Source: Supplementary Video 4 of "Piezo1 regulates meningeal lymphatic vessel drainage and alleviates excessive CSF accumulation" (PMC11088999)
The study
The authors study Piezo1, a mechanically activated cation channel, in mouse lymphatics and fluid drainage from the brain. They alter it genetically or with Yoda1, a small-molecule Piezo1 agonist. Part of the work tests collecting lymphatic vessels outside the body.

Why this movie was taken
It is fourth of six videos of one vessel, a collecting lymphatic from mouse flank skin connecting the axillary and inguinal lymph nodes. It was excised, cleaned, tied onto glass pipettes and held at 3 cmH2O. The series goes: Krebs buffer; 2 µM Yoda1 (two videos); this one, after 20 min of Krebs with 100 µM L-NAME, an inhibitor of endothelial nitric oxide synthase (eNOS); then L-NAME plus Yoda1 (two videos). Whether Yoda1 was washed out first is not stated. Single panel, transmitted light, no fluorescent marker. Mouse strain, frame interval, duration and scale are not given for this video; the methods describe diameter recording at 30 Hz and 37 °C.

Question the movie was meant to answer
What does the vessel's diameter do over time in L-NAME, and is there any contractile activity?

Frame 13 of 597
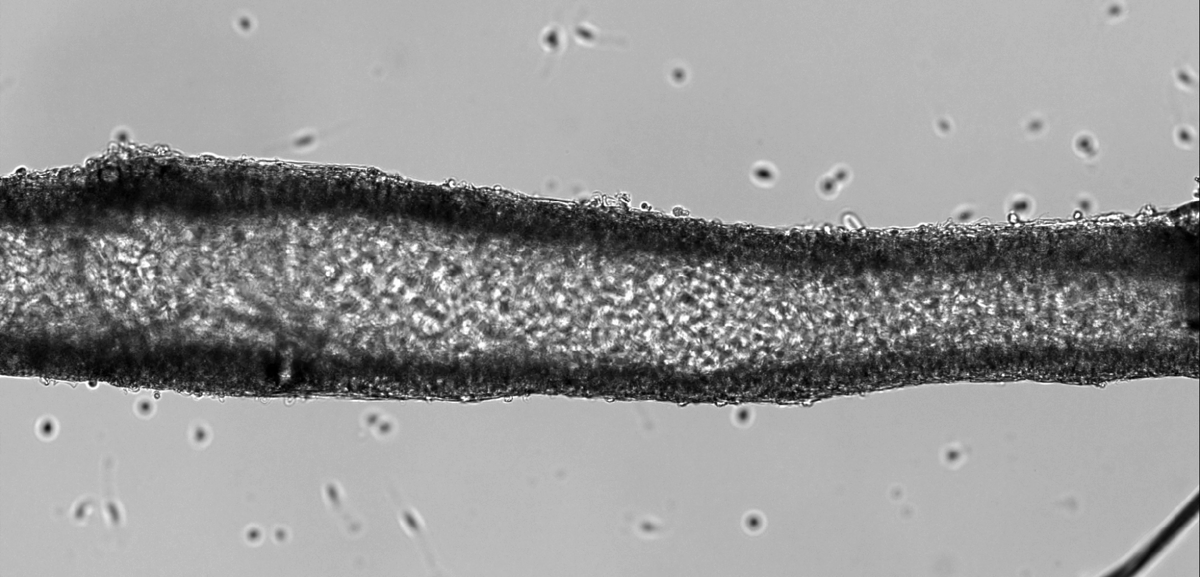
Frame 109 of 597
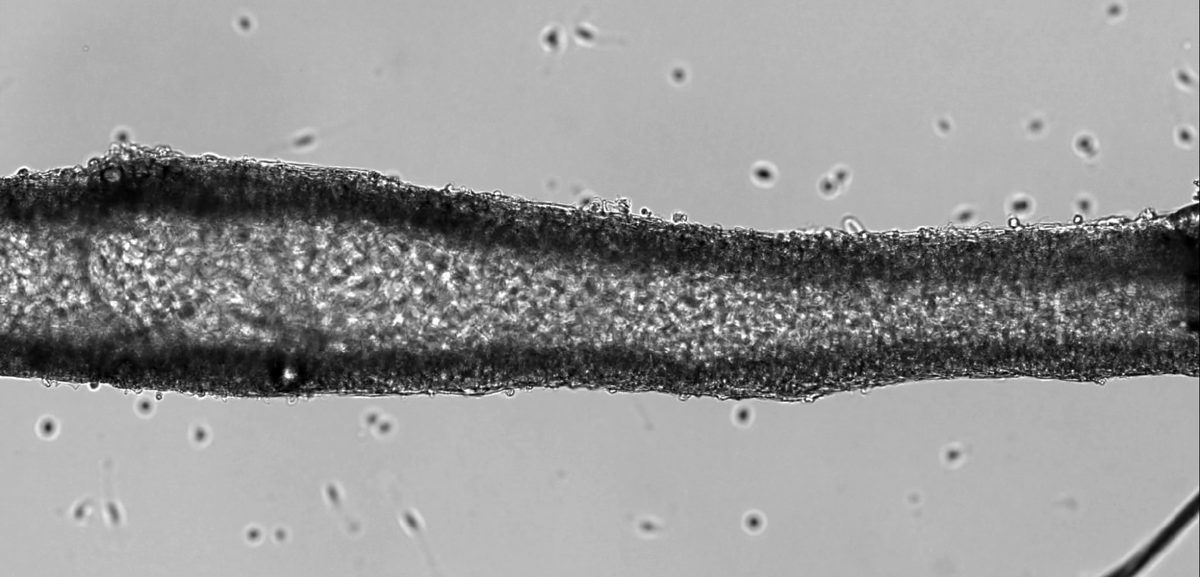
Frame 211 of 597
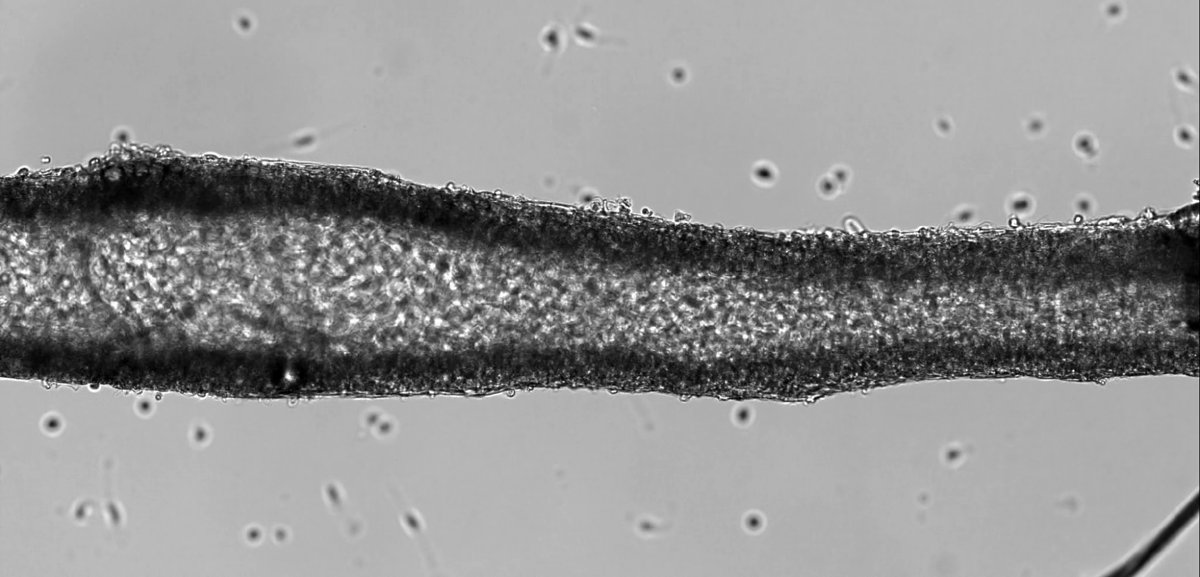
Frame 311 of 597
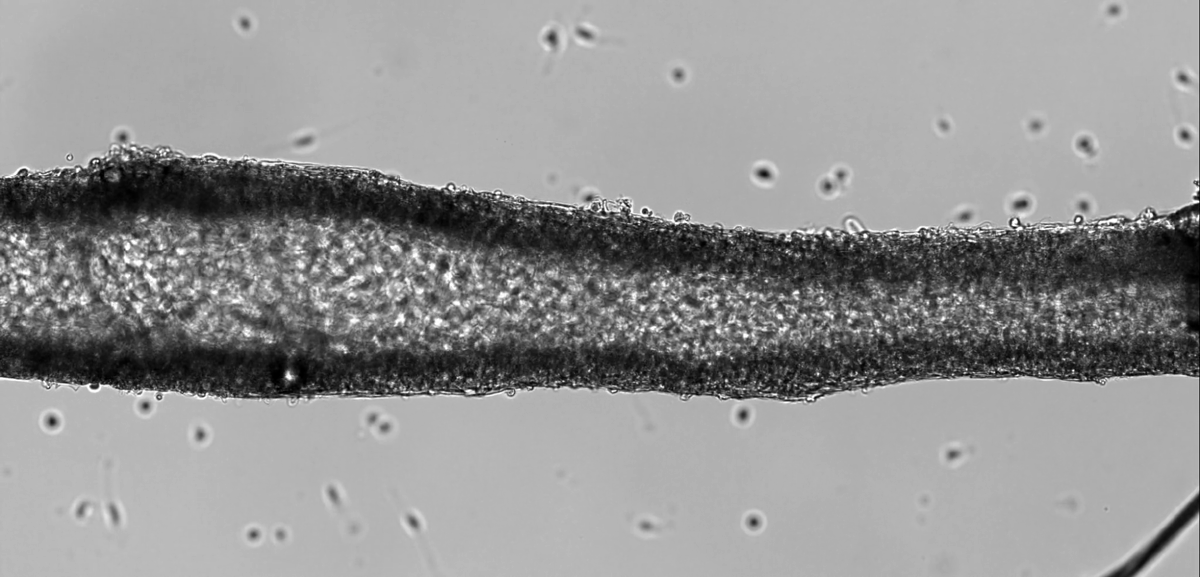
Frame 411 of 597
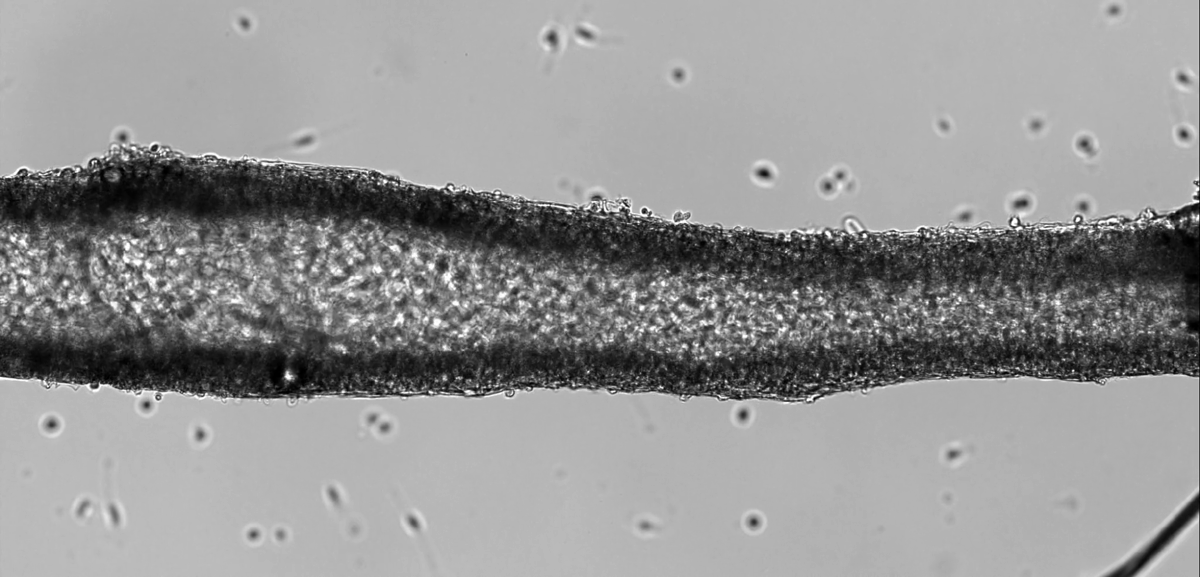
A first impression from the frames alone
Wenckebach-like dropped contraction between two parts of one lymphatic. The muscle beats faster while squeezes of the broad half get shallower and later. One squeeze of the narrow stretch, starting near frame 258, then fails to reach the broad half. The kymograph of the broad-half wall shows the shrinking excursions, one prolonged refill to about frame 265, then regular beats again; the tracking in the notes adds the lengthening delay and its reset. In heart tissue this pattern marks rate-dependent conduction failure into incompletely recovered muscle. That is inferred here, because two weakly coupled pacemakers slipping by a cycle would look the same. The event occurs once, in one vessel.

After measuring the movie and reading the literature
One lymphatic half skips a beat, then rejoins
In one excised mouse lymphatic vessel, while it was beating fast, one contraction from the narrow end died out partway along, and the wide half next contracted about together with the narrow end and slipped back into its usual lag over several beats.

What is untested comes first: there is no voltage, calcium or pacing, and the event occurs once, in one of six movies of one vessel. Mechanism is therefore inferred.

A collecting lymphatic pumps by waves of muscle contraction. In this vessel, under an inhibitor of nitric oxide synthase, the narrow end contracts first and the broad half follows about five frames (about one second, frame time inferred) later.

The reported event is real. Between frames 183 and 258 the narrow end speeds up from an interval of about 13 to about 9.6 frames, and squeezes near the boundary fade from about 19 to 1 pixel. The contraction that passes the narrow end at frame 258 leaves only a trace beyond the boundary, and the broad half waits 13.1 frames before contracting again. Each wall shows it separately, and I found no sign of spliced frames.

Is this Wenckebach block, in which conduction lengthens, fails once and resets? Partly. End to end the delay hardly grows (4.6 to 5.7 frames), but across the boundary it rises from about 1.9 to 3.3 before failure. An equal delay later caused no drop. The failing wave has the shortest recovery of the movie, 3.9 frames, and meets a broad half still contracted; that fits a refractory block.

The recovery fits less well. After a Wenckebach pause the driver should lead. Here the broad half is ahead by 0.2 to 0.6 frame on three timing markers and tied on the fourth, so the safe statement is that it is not later. In the two Yoda1-only movies all 19 narrow-led beats reach the broad half at least 1.1 frames later by the earliest marker, and 6 of 25 beats start on the broad side. Over the next three beats the broad half keeps an interval of 11.0 to 11.2 frames while the narrow end runs at about 9.6 to 10.0; the lag reopens until the narrow end slows. I read this as a brief loss of capture between two self-firing regions, at about 0.6. A slip of coupled oscillators without block, or atypical Wenckebach block, is not excluded.

No other movie sustains so fast a run, so the event cannot be tied to the inhibitor.

The source paper's figures report diameter, tone, amplitude and frequency, not spread. Competing pacemakers and waves that fail to travel the whole vessel are already published. What remains new is one beat-by-beat record, and two classic papers on coordination could not be read.

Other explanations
A. Pure Wenckebach periodicity (one driver; the pause resets conduction). For: boundary delay rises over about three beats before failure; pause shorter than two cycles; fast rate; near-zero delay after a pause is a tie by one marker. Against: three of four markers put the broad half first after the pause; delay is not a single function of recovery (recovery 7.8 gives 3.2 after the pause, 4.6 at R183), although tissue memory could do this; increments after the pause do not decrease; one drop, no cycle. About 0.15.
B. Slip of two weakly coupled oscillators without block. For: near-constant broad-half interval after the slip, gradual relocking, amplitude cancelling at the boundary in antiphase. Against: boundary delay rises before failure at a fixed place. The video does not cleanly separate this from the best explanation. About 0.19.
C. Mechanical only: the electrical beat occurred without visible shortening, or pressure from the narrow end distended the broad half. For: the broad half refills beyond its usual size. Against: does not predict the drift afterwards. Untested. About 0.05.
D. Video or tracking artefact: checks speak against it. About 0.01.

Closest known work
Nearest, PMC7600536 (opened, passages read): mouse popliteal collectors. Control vessels conduct at 7-10 mm/s, usually from one dominant pacemaker, sometimes from either end; without muscle connexin45 there are many pacemakers whose waves fail to entrain the segment. Same: competing sites, cut-off waves. Differs: failure there is genetic; here one rate-linked loss of capture with relocking, genotype not given.
PMC12148206 (opened, passages read): rat mesenteric collectors; imposed flow or inflow-pressure steps stop many waves from travelling the full length, the pressure effect also with NO signalling blocked; describes a model in which refractory neighbours cannot be activated and arrhythmic patterns arise. Same: partial conduction. Differs: provoked; no beat-by-beat delay and recapture in the passages read.
PMC12425481 (opened, passages read): lymphatic muscle cells are the pacemakers and a local stimulus starts a propagated contraction. No dropped beat in the passages read.
PMC10692214 (opened, passages read): 1D model; cites McHale & Meharg 1992 and Crowe et al. 1997 on coordination. I read neither (one guessed id was not in the open collection); they may hold dropped beats.
Searches for Wenckebach-like block in lymphatics returned none.
Left as new: only the beat-by-beat course of one unprovoked loss and recovery of capture.

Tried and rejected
First threshold edge tracker failed where debris sits by the wall; replaced, and sites 280, 380, 400, 980, 1000 dropped. Whole-movie beat counts do not show the drop because the lag shifts the ends (48 and 48); beats were paired one by one. A firm claim that the broad half 'starts first' after the pause was narrowed to 'not later': three markers lead, one ties. A straight-line fit of delay on recovery (SD 0.25 frame, r -0.46 outside the event) misses the post-pause delays but is extrapolated. Short interval alone as trigger: isolated intervals of 9.8-10.1 in Videos 5 and 6 gave no drop. The right-edge reference gave false extra peaks in Video 1 (54 peaks, 8 'broad-led'); the clean reference gives 45 of 45 narrow-led.

